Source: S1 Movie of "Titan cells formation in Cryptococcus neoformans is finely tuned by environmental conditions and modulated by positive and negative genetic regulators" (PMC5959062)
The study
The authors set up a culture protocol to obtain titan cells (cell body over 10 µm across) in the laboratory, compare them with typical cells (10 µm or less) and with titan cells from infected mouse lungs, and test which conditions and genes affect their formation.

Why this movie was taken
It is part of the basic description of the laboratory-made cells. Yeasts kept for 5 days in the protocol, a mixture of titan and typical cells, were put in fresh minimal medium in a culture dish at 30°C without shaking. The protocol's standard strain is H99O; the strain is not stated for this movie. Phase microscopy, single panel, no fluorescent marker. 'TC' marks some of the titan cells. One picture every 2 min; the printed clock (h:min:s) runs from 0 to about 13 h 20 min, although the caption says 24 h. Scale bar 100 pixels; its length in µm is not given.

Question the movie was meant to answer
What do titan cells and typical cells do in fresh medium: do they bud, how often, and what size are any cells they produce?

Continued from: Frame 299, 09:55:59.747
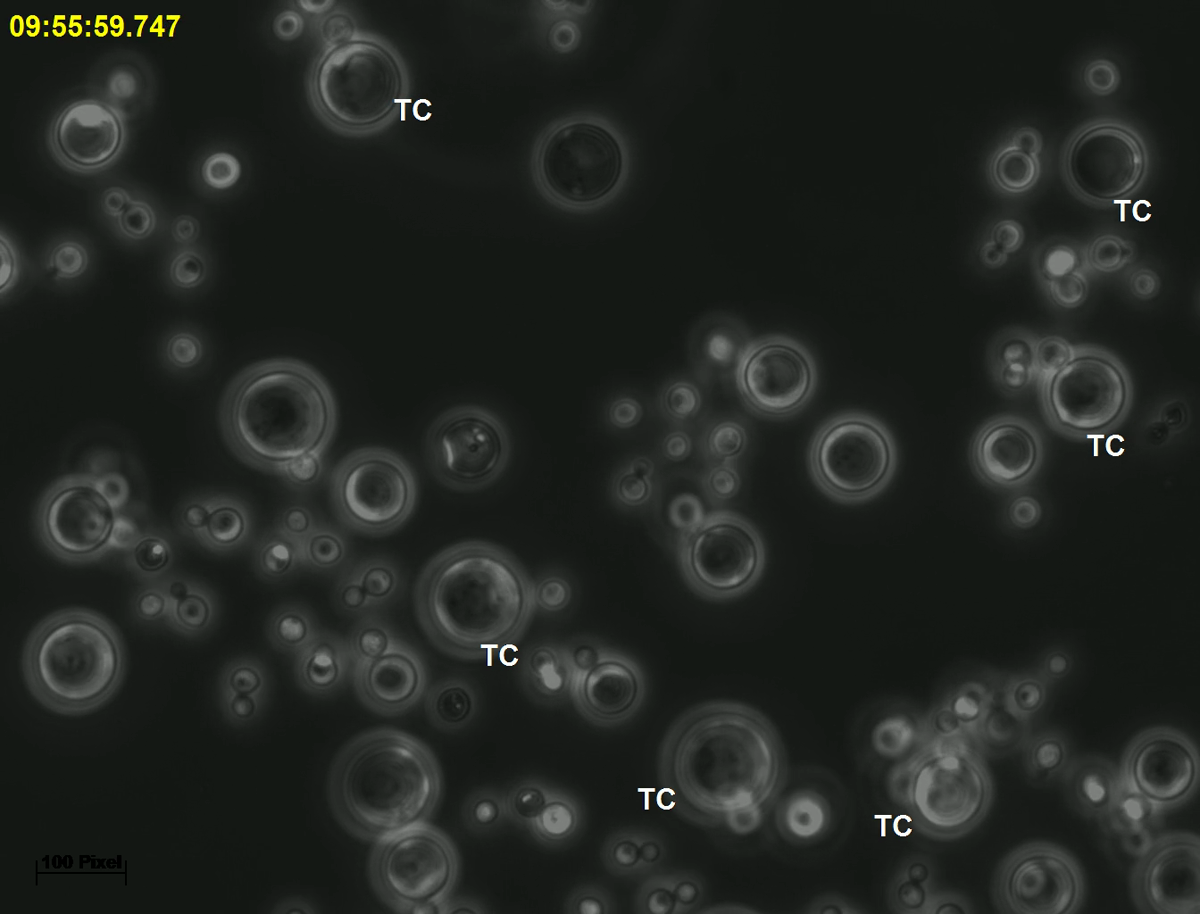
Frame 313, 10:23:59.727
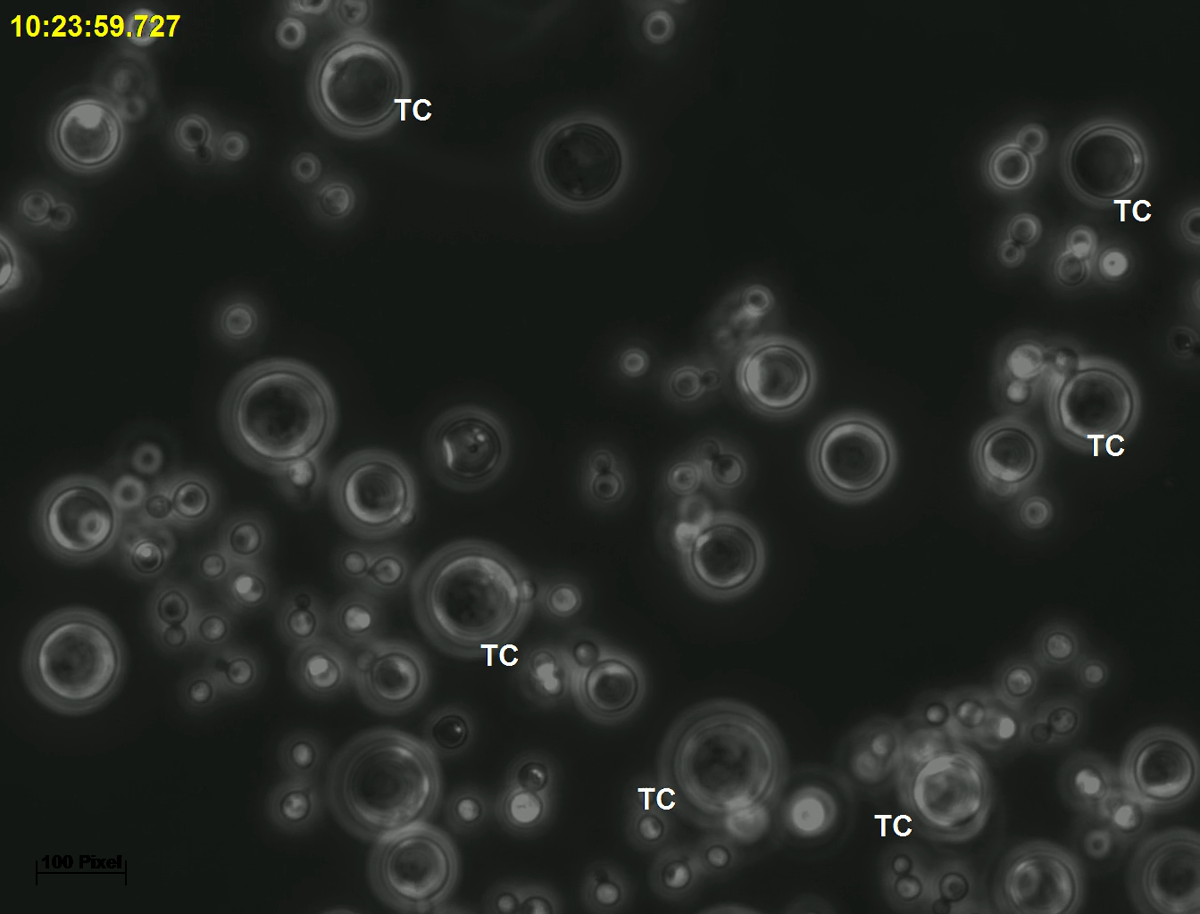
The central titan is entering a second round of budding: a new small bump stands at its rim by about 10:12, facing the first daughter, which sits farther out. Successive visible buds are thus roughly 75 to 80 min apart, and the shared site again suggests reused polarity landmarks. The largest titan's second bud also swells, the uppermost releases its third daughter by about 10:24, and a fresh small bud shows on the right-hand titan by about 10:20. No mother changes diameter.

Recruitment is still incomplete. The mid-sized yeast beside the largest unlabelled left-hand cell now starts a bud, first as a bright rim spot and then as a bump. The large cell itself still holds its bud, and a tiny second body at that bud's far end appears from about 10:20; it grows out of the bud and not the mother, so the daughter is probably budding before she has left. The upper-right titan still shows no clear bud.

Small cells are fast: one drifting at far left takes its bud from barely visible to more than half its own width in about 28 min. A small daughter needs little wall or cytoplasm, which probably explains this pace. Accumulating small cells may also be nudging the right-hand titan sideways.

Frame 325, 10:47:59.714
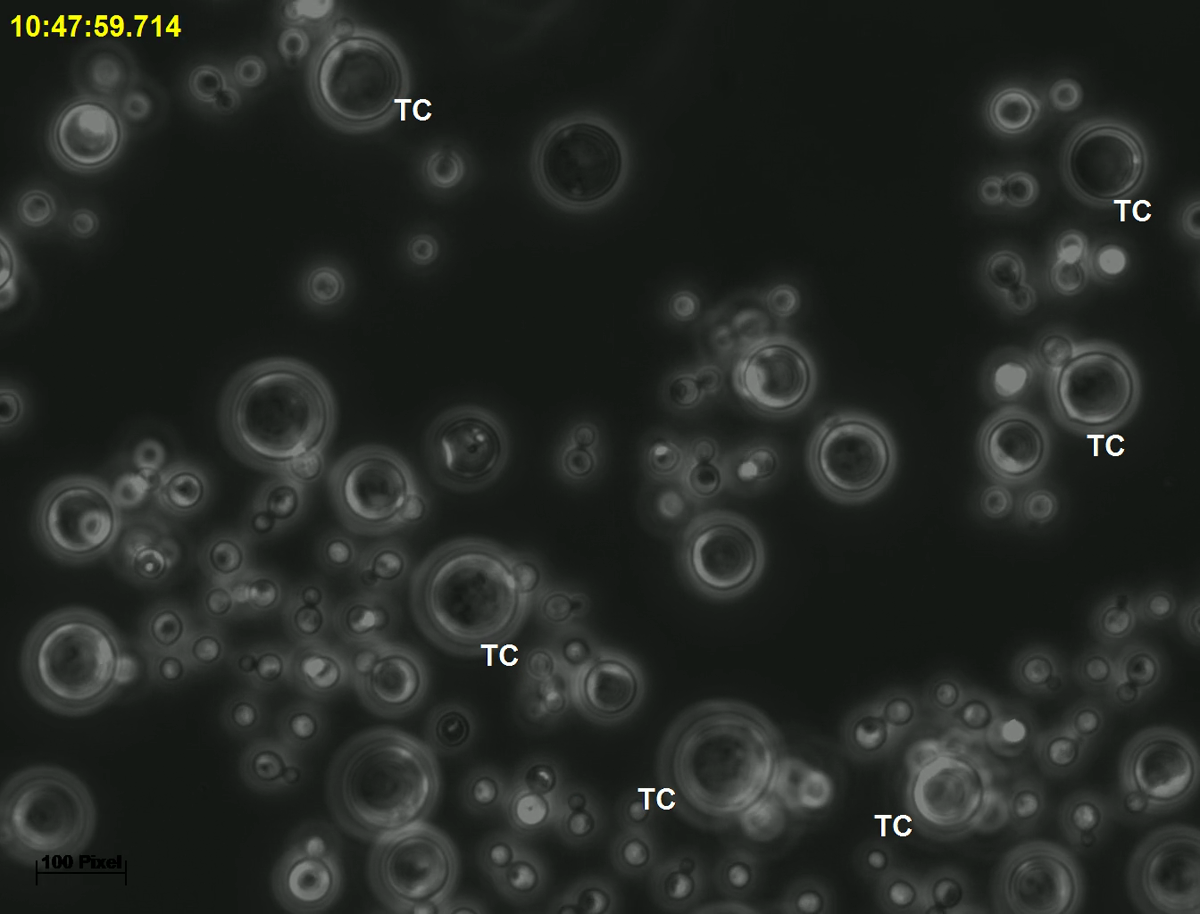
The population is now expanding mostly through small cells, while large mothers are still being recruited one by one. The large unlabelled cell at the far left, unbudded for over 10 h, shows a small bud by about 10:34 that keeps growing. It lags even longer than the labelled titans that budded, so late entry is not confined to them. The upper-right titan still has no visible bud.

Mothers that started earlier keep turning over. The largest unlabelled left-hand cell lets go of its first daughter at about 10:38, nearly an hour and a half after the bud first showed; the daughter leaves already carrying a bud, and another bud is at once visible in her place. The uppermost titan has a fourth bud by about 10:36. The central titan's second bud enlarges while its mother keeps its width. The mid-sized yeast beside the right-hand titan releases a daughter that had been partly hidden beneath it, and the small yeast beside the upper-right titan parts from its latest bud.

The far-left small pair is coming apart, about 55 min after its bud first showed. Around the lower-right titan, small cells spread outward, many in mother–bud pairs, suggesting that daughters separate readily rather than staying joined in chains. The large cell and budded yeast newly seen at lower left drifted in.

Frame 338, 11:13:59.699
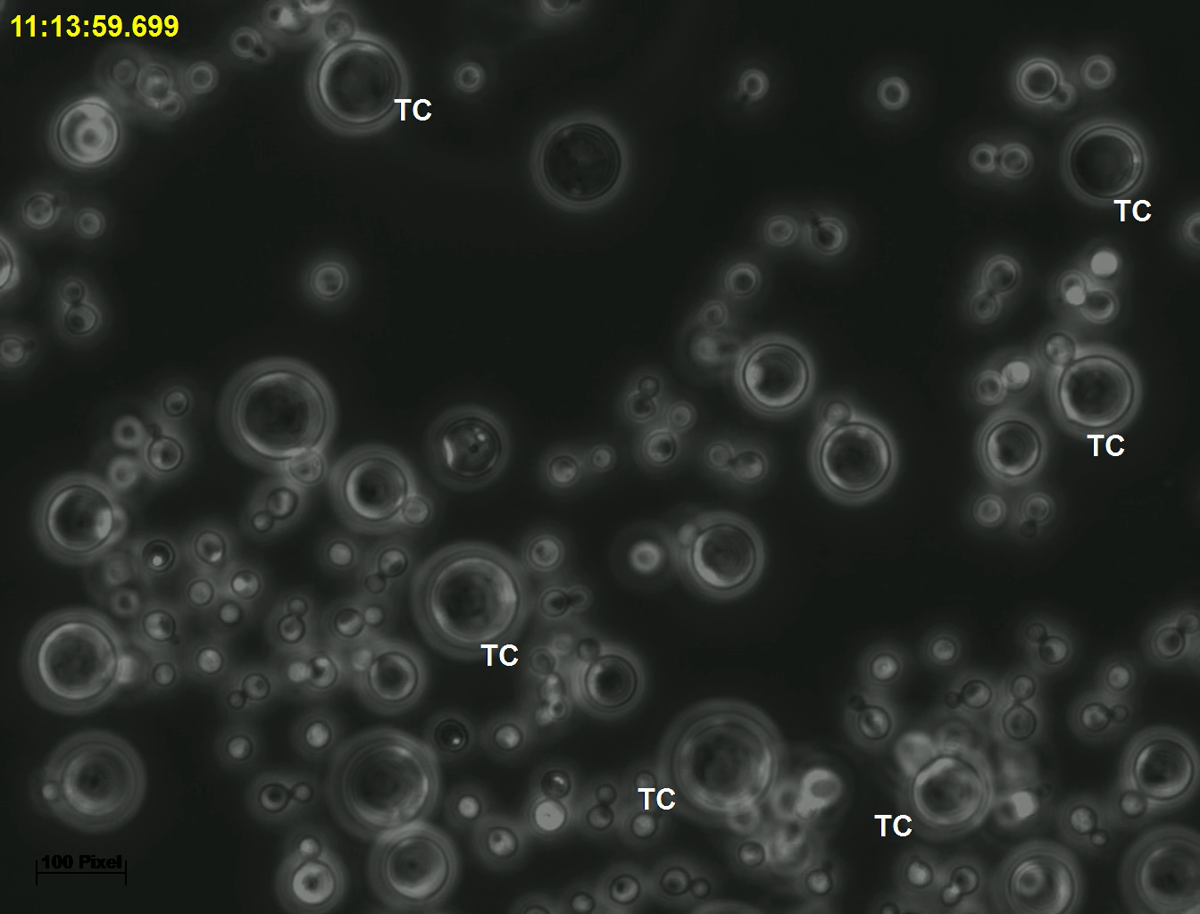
Large mothers are still leaving lag one at a time. The big unlabelled cell below and to the right of the upper-middle budding yeast commits only now: a bump appears by about 10:50 and swells into a small round bud by 11:14, while the mother's width stays constant. The large cell that drifted in at lower left also carries a small bud.

The titans meanwhile go round again. The largest releases its second daughter at about 10:56 and has a third bud by 11:04 at the same spot, 80 min after the previous one. The central titan releases its second daughter at about 10:58, some 45 to 50 min after the bud appeared: its rim is smooth where the bud sat, and a small cell lies just outside.

In the left-hand mid-sized cell, another round spot over the body becomes a bump at its side, a further hidden bud in a series that began before 7 h. One small pair develops a clear gap as it drifts, and the small yeast beside the upper-right titan starts a further bud.

The upper-right titan shows no bud. Nor do the faint large cell right of the uppermost titan, the shrunken cell above the central titan, or the large member of the touching pair; the shrunken one is probably dead, the others may be quiescent or dead.

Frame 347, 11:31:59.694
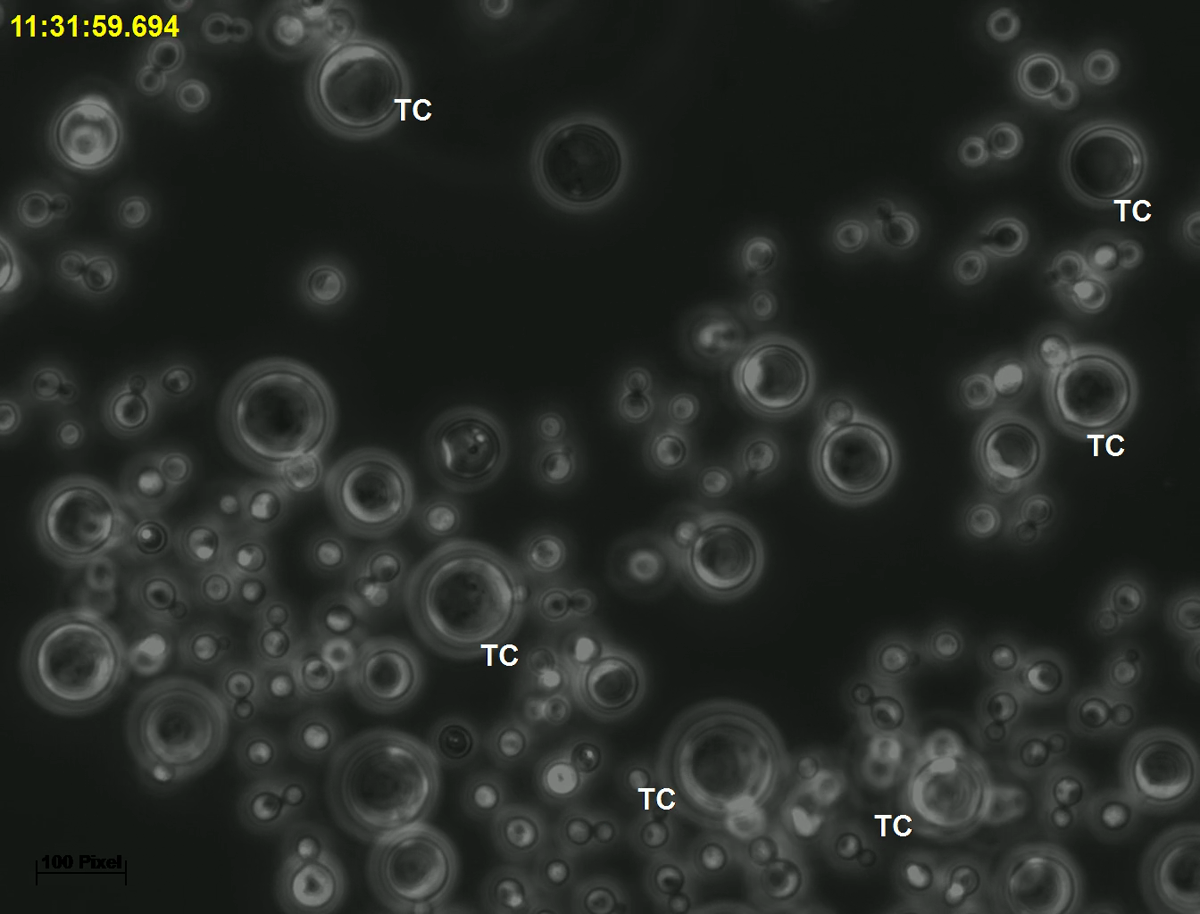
The mid-sized yeast beside the largest unlabelled left-hand cell completes a budding cycle. The bud it began around 10:15 to 10:20 pulls clear of its wall by about 11:20, and the daughter then sits slightly farther away with a visible gap. That is roughly an hour from first bump to separation, within the pace already seen in the titans. The large cell at the left edge releases its first daughter too: the bud against its wall jumps outward at about 11:32, an hour after it appeared.

The central titan starts its third bud at about 11:22, just over 70 min after the second and again at the same part of the rim, and the largest titan's third bud swells. The large cell that drifted in at lower left turns as it moves, and its small bud turns with it, which confirms attachment. The late-starting large cell right of centre keeps its bud after about 40 min. The mothers' widths hold steady.

The upper-right titan and the few unlabelled large cells that have not divided remain without visible buds while small mother–bud pairs drift past. They share this medium with dividing neighbours, so an internal state, such as quiescence, damage or death, probably holds them back.

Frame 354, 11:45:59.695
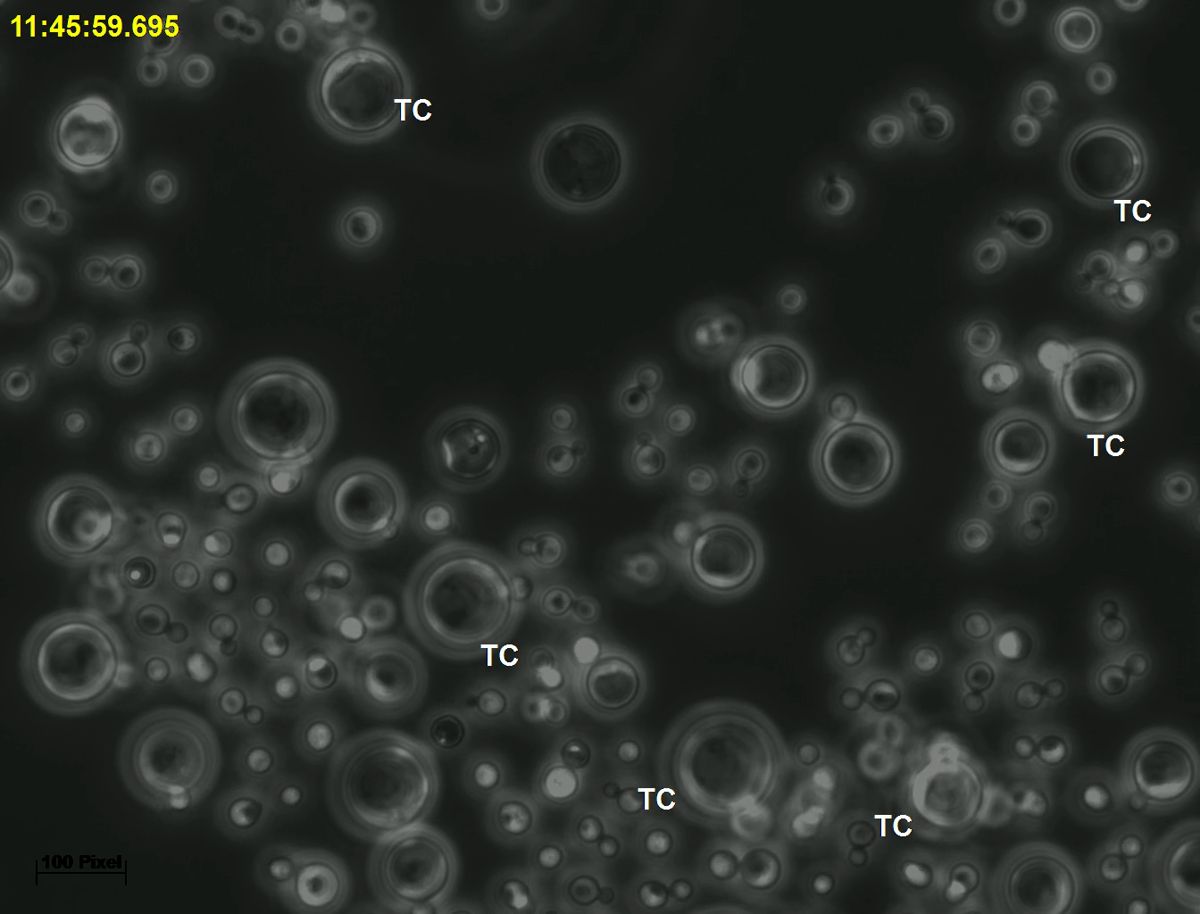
The mid-sized yeast beside the largest unlabelled left-hand cell goes straight into another round: a small spot at its rim by about 11:36 becomes a bump by 11:46. That is only 15 to 20 min after its previous daughter pulled clear, and about 75 to 80 min after the previous bud first showed. Once out of lag, this mother apparently needs little growth before rebudding. The bump faces the side where the last daughter left, again suggesting reused polarity landmarks, though the cell has also shifted slightly. The large cell at the far left does the same even faster, with a new bud at its old site by about 11:38, some 6 min after its daughter moved off. The uppermost titan parts from its fourth daughter and shows a fifth bud by about 11:46.

Small cells keep separating. One touching pair beneath the far-left group opens a clear gap within a few minutes, fitting final release of a daughter, although simple contact between neighbours is possible. By contrast, the late-starting large cell right of centre still holds its bud after nearly an hour, without visibly widening itself.

The upper-right titan and the few undivided unlabelled large cells again show no clear bud.

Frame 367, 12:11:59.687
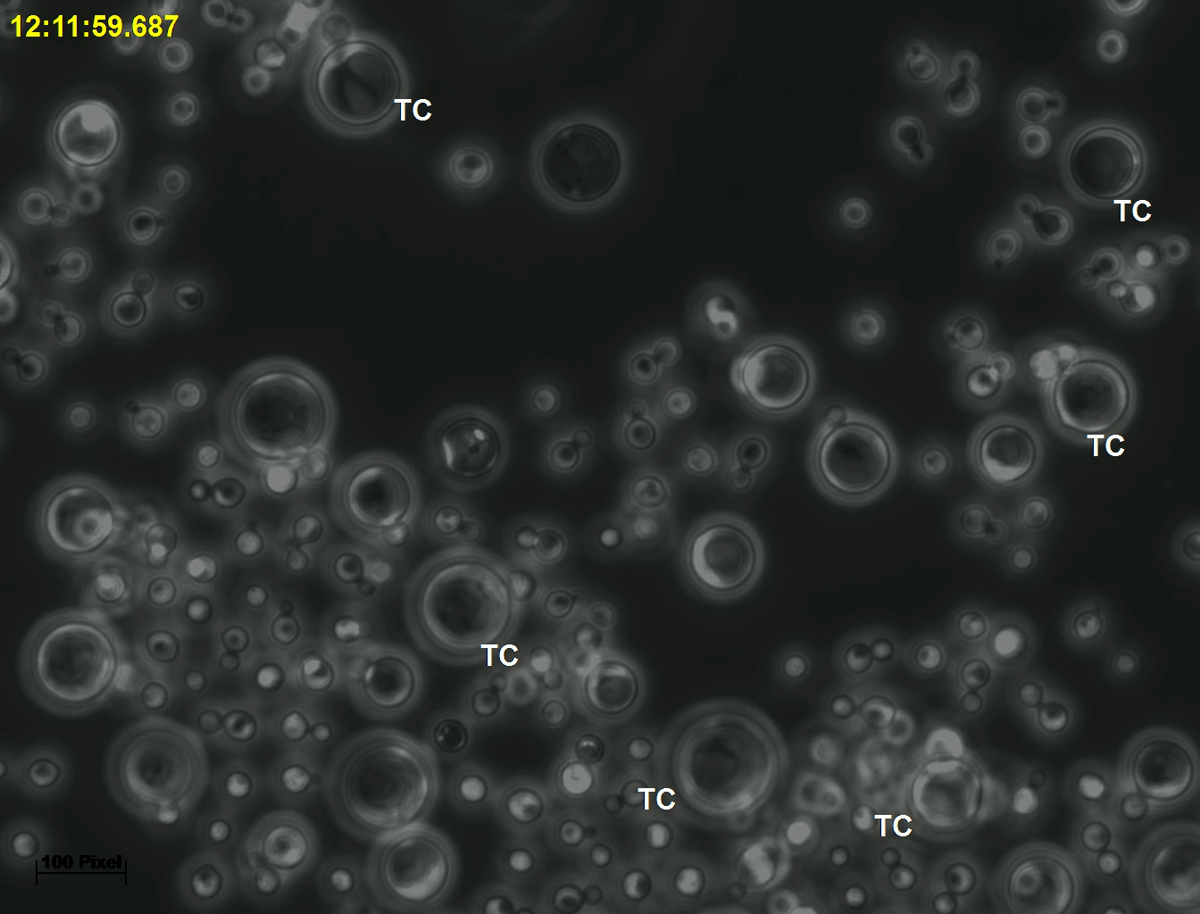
The small yeasts move from releasing one daughter to making the next almost without pause. In a pair just above the left-hand mid-sized yeast, a gap is open by about 11:50 and the larger partner already carries a tiny new bud. Below the largest unlabelled left-hand cell, a small yeast with no clear bud at 11:46 shows one by 11:50, and the bud passes half its mother's width by 12:12.

Large mothers also keep cycling. The late-starting cell right of centre releases its first daughter at about 11:50, after an hour's growth, and has a second bud at the same place by 12:00. The largest titan releases its third daughter at about 12:00 and shows a fourth bud by 12:10. The largest left-hand cell puts out a third bud from its wall at about 11:50, beside the daughter still resting there. Another small body appears at the right-hand titan; it could be the mother's new bud or a bud on her daughter.

The upper-right titan and the few undivided unlabelled large cells still show no clear bud.

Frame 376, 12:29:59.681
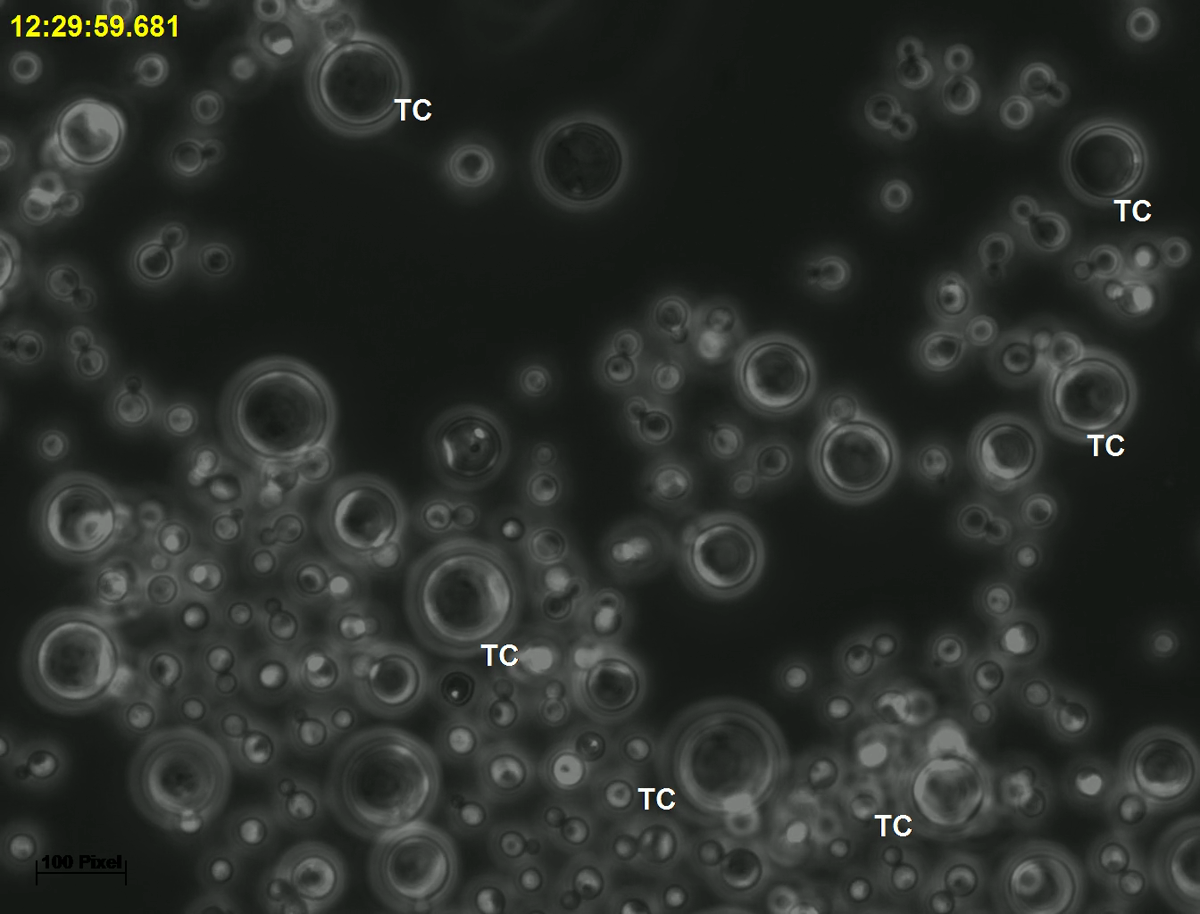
The large mothers continue to bud at their own pace. The late starter right of centre swells its second bud while keeping its own width. The largest titan's fourth bud grows at its lower rim, fixed to the very site where the first three stood, so it is not a neighbour lying there by chance. The central titan releases its third daughter at about 12:16, roughly 50 min after the bud appeared. The mid-sized yeast beside the largest unlabelled left-hand cell is pushed aside, and its bud, now almost an hour old, moves with it and so is still attached. The lower-left large cell also shifts together with its bud.

The upper-middle budding yeast releases a daughter: the body against its side comes away at about 12:22 to 12:24 as a round cell, leaving a smooth rim, and small cells lie just beyond.

One apparently unbudded small yeast drifting above the upper-middle cell now carries a bud, either new or turned into view. The upper-right titan and the few undivided unlabelled large cells still show none, strengthening the case for a lasting block.

